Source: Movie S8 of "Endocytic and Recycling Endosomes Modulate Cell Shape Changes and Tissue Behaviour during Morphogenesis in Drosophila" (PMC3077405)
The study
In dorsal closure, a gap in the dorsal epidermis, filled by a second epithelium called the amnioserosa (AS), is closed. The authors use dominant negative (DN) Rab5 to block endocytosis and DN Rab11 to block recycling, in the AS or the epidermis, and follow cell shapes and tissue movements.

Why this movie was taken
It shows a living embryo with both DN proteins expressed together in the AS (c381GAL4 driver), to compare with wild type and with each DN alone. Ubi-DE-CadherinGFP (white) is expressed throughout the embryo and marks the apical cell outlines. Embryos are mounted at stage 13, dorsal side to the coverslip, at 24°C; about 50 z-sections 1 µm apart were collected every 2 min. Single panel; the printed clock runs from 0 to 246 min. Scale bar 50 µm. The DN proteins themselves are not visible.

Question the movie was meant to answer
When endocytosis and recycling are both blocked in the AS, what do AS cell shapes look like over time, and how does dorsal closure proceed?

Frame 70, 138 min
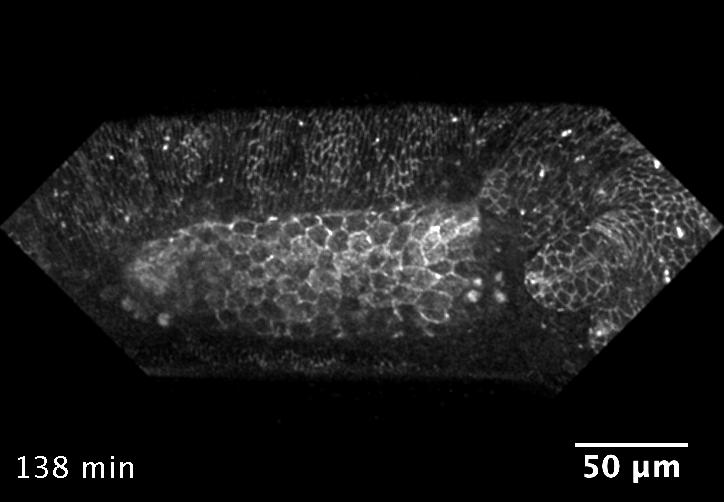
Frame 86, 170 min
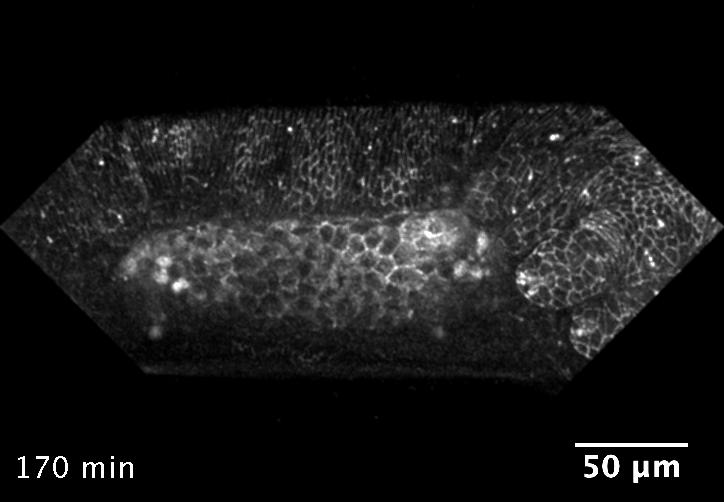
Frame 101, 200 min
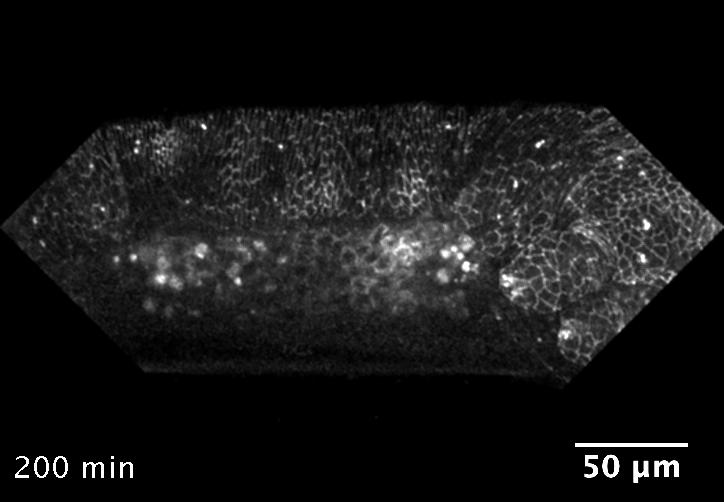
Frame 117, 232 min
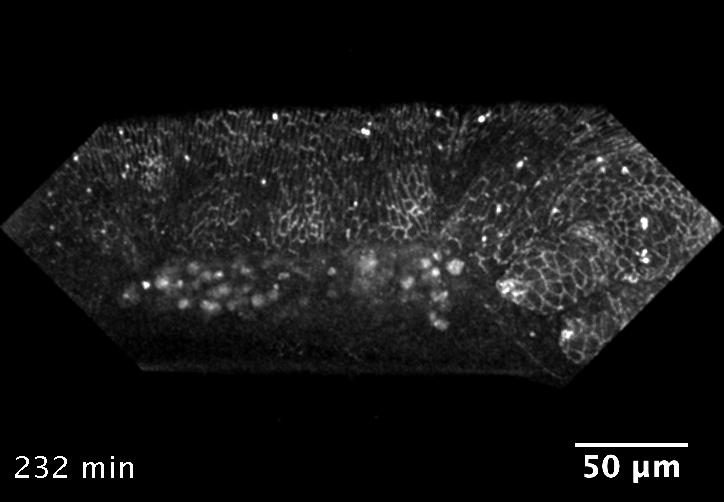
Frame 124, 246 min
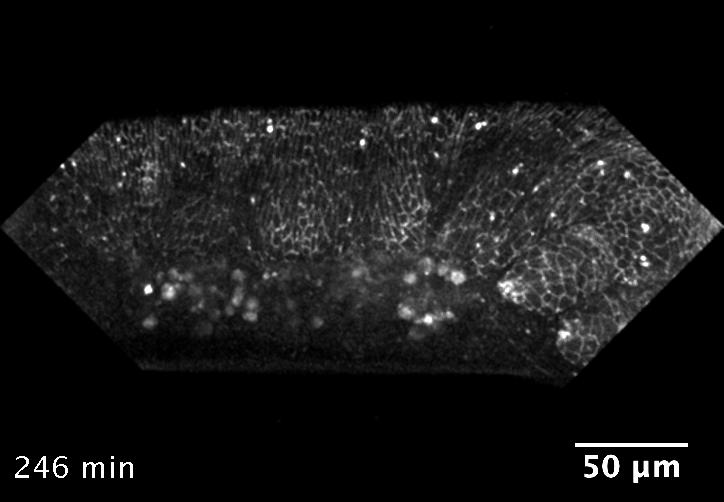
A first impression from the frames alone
Epidermis speeds up after near-stalling, just as the AS loses coherence. Seen: after little progress at about 122-154 min, the nearer sheet moves steadily from about 180 min to the end while the posterior lobes barely shift. Its spots and elongated cells move as a unit. Inference: the coherent doubly blocked AS may have become a brake (stiff, crowded or strongly adherent), and losing it lets the epidermal cable or stored tension move the flank. Traction from internalised AS, or late trunk rolling, could look the same.

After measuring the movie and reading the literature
Stalled closure restarts before the covering tissue visibly dissolves
In one fly embryo with two trafficking steps blocked in the tissue filling the dorsal gap, the visible skin edge pauses for about half an hour and then regains its earlier speed; over most of its length the restart comes before the filling tissue visibly falls apart, while that tissue is narrowing again, which speaks against a brake released by collapse but does not prove the cause.

The tests that would settle the cause, laser cuts and roll-corrected stacks, cannot be run here, and only one double-blocked embryo was filmed. What follows is order of events, not force.

Dorsal closure normally runs as one smooth process: the amnioserosa (AS) contracts and the epidermis follows. Here, with endocytosis and recycling both blocked in the AS, the nearer epidermal flank advances, stops and advances again. This is real: about 22 µm/h at 60-115 min, about zero at 125-154, 12-17 at 154-200 and about 22 afterwards (kymographs).

The proposed release by AS collapse fits the order poorly. Five of eight stretches of flank restart before 180 min, mostly at 150-164 min; three, at the two ends, move steadily only from about 180 min. The AS is still a visible sheet until about 182 min and is lost by about 188-200. Its dorsoventral narrowing falls from about 0.4 per hour to near zero at 128-150 min and then returns: five of six windows after 150 min show narrowing. That the AS is pulling again is inference; a pushed sheet would narrow too.

Several measurements speak against my reading. AS contrast was already falling at 140-156 min in three of the five early stretches, so gradual loosening may accompany the restart. In one window, 174-182 min, narrowing is not detectable although the edge moves. Posterior AS narrowing is weak at first. A second acceleration, near 196 min, coincides with final AS loss, as the brake idea predicts. Against the brake, two early stretches restart without loss of contrast, and posterior epidermis later moves beside persisting AS.

Rolling also contributes. At 60-115 min tail and mid-AS drift the same way at 15-19 µm/h, and during the stall they drift back about 4 µm/h. One flank alone thus exaggerates the stall. Rolling is unlikely to explain the late advance alone, since the tail is still, but the far flank is too foreshortened to decide.

None of four other movies (wild type, two AS>Rab5DN, one AS>Rab11DN) shows stall and restart of closure. In one Rab5DN embryo the AS disappears without clear acceleration.

The source paper already plots the event: Figure 6E is nearly flat at about 54 µm from 120 to 150 min and then falls to about 10 µm, without comment in the text. What remains new is timing and rolling in one embryo. A later study finds late-resuming AS delaminations after Myosin inhibition and few with Rab5DN; another finds that the epidermis resists the AS. Delayed AS ingression is plausible but untested.

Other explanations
1. Brake released by AS loss (first reader). For: contrast falls at 140-156 min in 3 of 5 early bins; second speed step at about 196 min coincides with final loss of the network; 3 of 8 bins restart only near 180 min. Against: AS visibly continuous until about 182 min; in 2 of 5 early bins motion restarts without loss of contrast; the most anterior strip (x 190-230), already low in contrast by 116 min, is unsteady (15, -1, 1, 15 µm/h at 156-188); posterior epidermis (x 430-510) moves at 17-20 µm/h at 196-212 beside AS still at 18-21 contrast units, though bright bodies contaminate this measure; in S2 the near flank hardly moves after AS loss (0 to 3, one bin 8 µm/h). Likelihood about 0.15.
2. Rolling as main cause of the late advance. For: rolling is clear at 60-115 min, and near/far asymmetries occur in S1, S2 and S6. Against: tail nearly still, far flank not moving outward, AS converges. The tail need not follow the trunk and the far flank is near the horizon. About 0.15.
3. Pulling by ingressing or dying AS cells: rounded bright bodies appear anteriorly at about 154-170 min. A form of the best explanation, not separable.
4. Late epidermis-driven movement (cable, head or trunk shaping), most possible after 200 min. About 0.12.

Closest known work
Nearest: PMC3077405 (source, opened): Fig 6E plots the same plateau and restart, uncommented. Left as new: only the timing relative to AS narrowing and dissolution, and the rolling component, in 1 embryo. PMC12402285 (opened by passages): AS>Rab5DN reduces delaminations, few and late; Myosin-inhibited AS slows closure and delaminations resume late; changing apoptosis is cited as changing closure speed. Differs: no double Rab5/Rab11 DN and no plateau-restart in the passages read. PMC9148979 (opened by passages): AS pulls and lateral epidermis actively resists, opposite in polarity to an AS brake. Abstract openings only: PMC3997421, PMC4718732, PMC8411571, PMC3174941. No abstract seen in 8 searches reported closure accelerating on AS loss; that is not proof of absence.

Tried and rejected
Dense optical flow gave no output; patch matching replaced it. Patch matching was checked on wild type S1, where it finds closure of 13-30 µm/h per flank at frames 70-99. AS contrast as a coherence measure is contaminated by bright bodies and depth; it partly speaks against my order of events and is reported so. Closure/roll decomposition from two flanks is unreliable here, as the far flank is foreshortened. Frame-level velocity peaks clip near 30 µm/h and are not used. Not run: manual cell tracking, strain in the control movies, patch tracking in S3, any 3D correction (stacks unavailable).

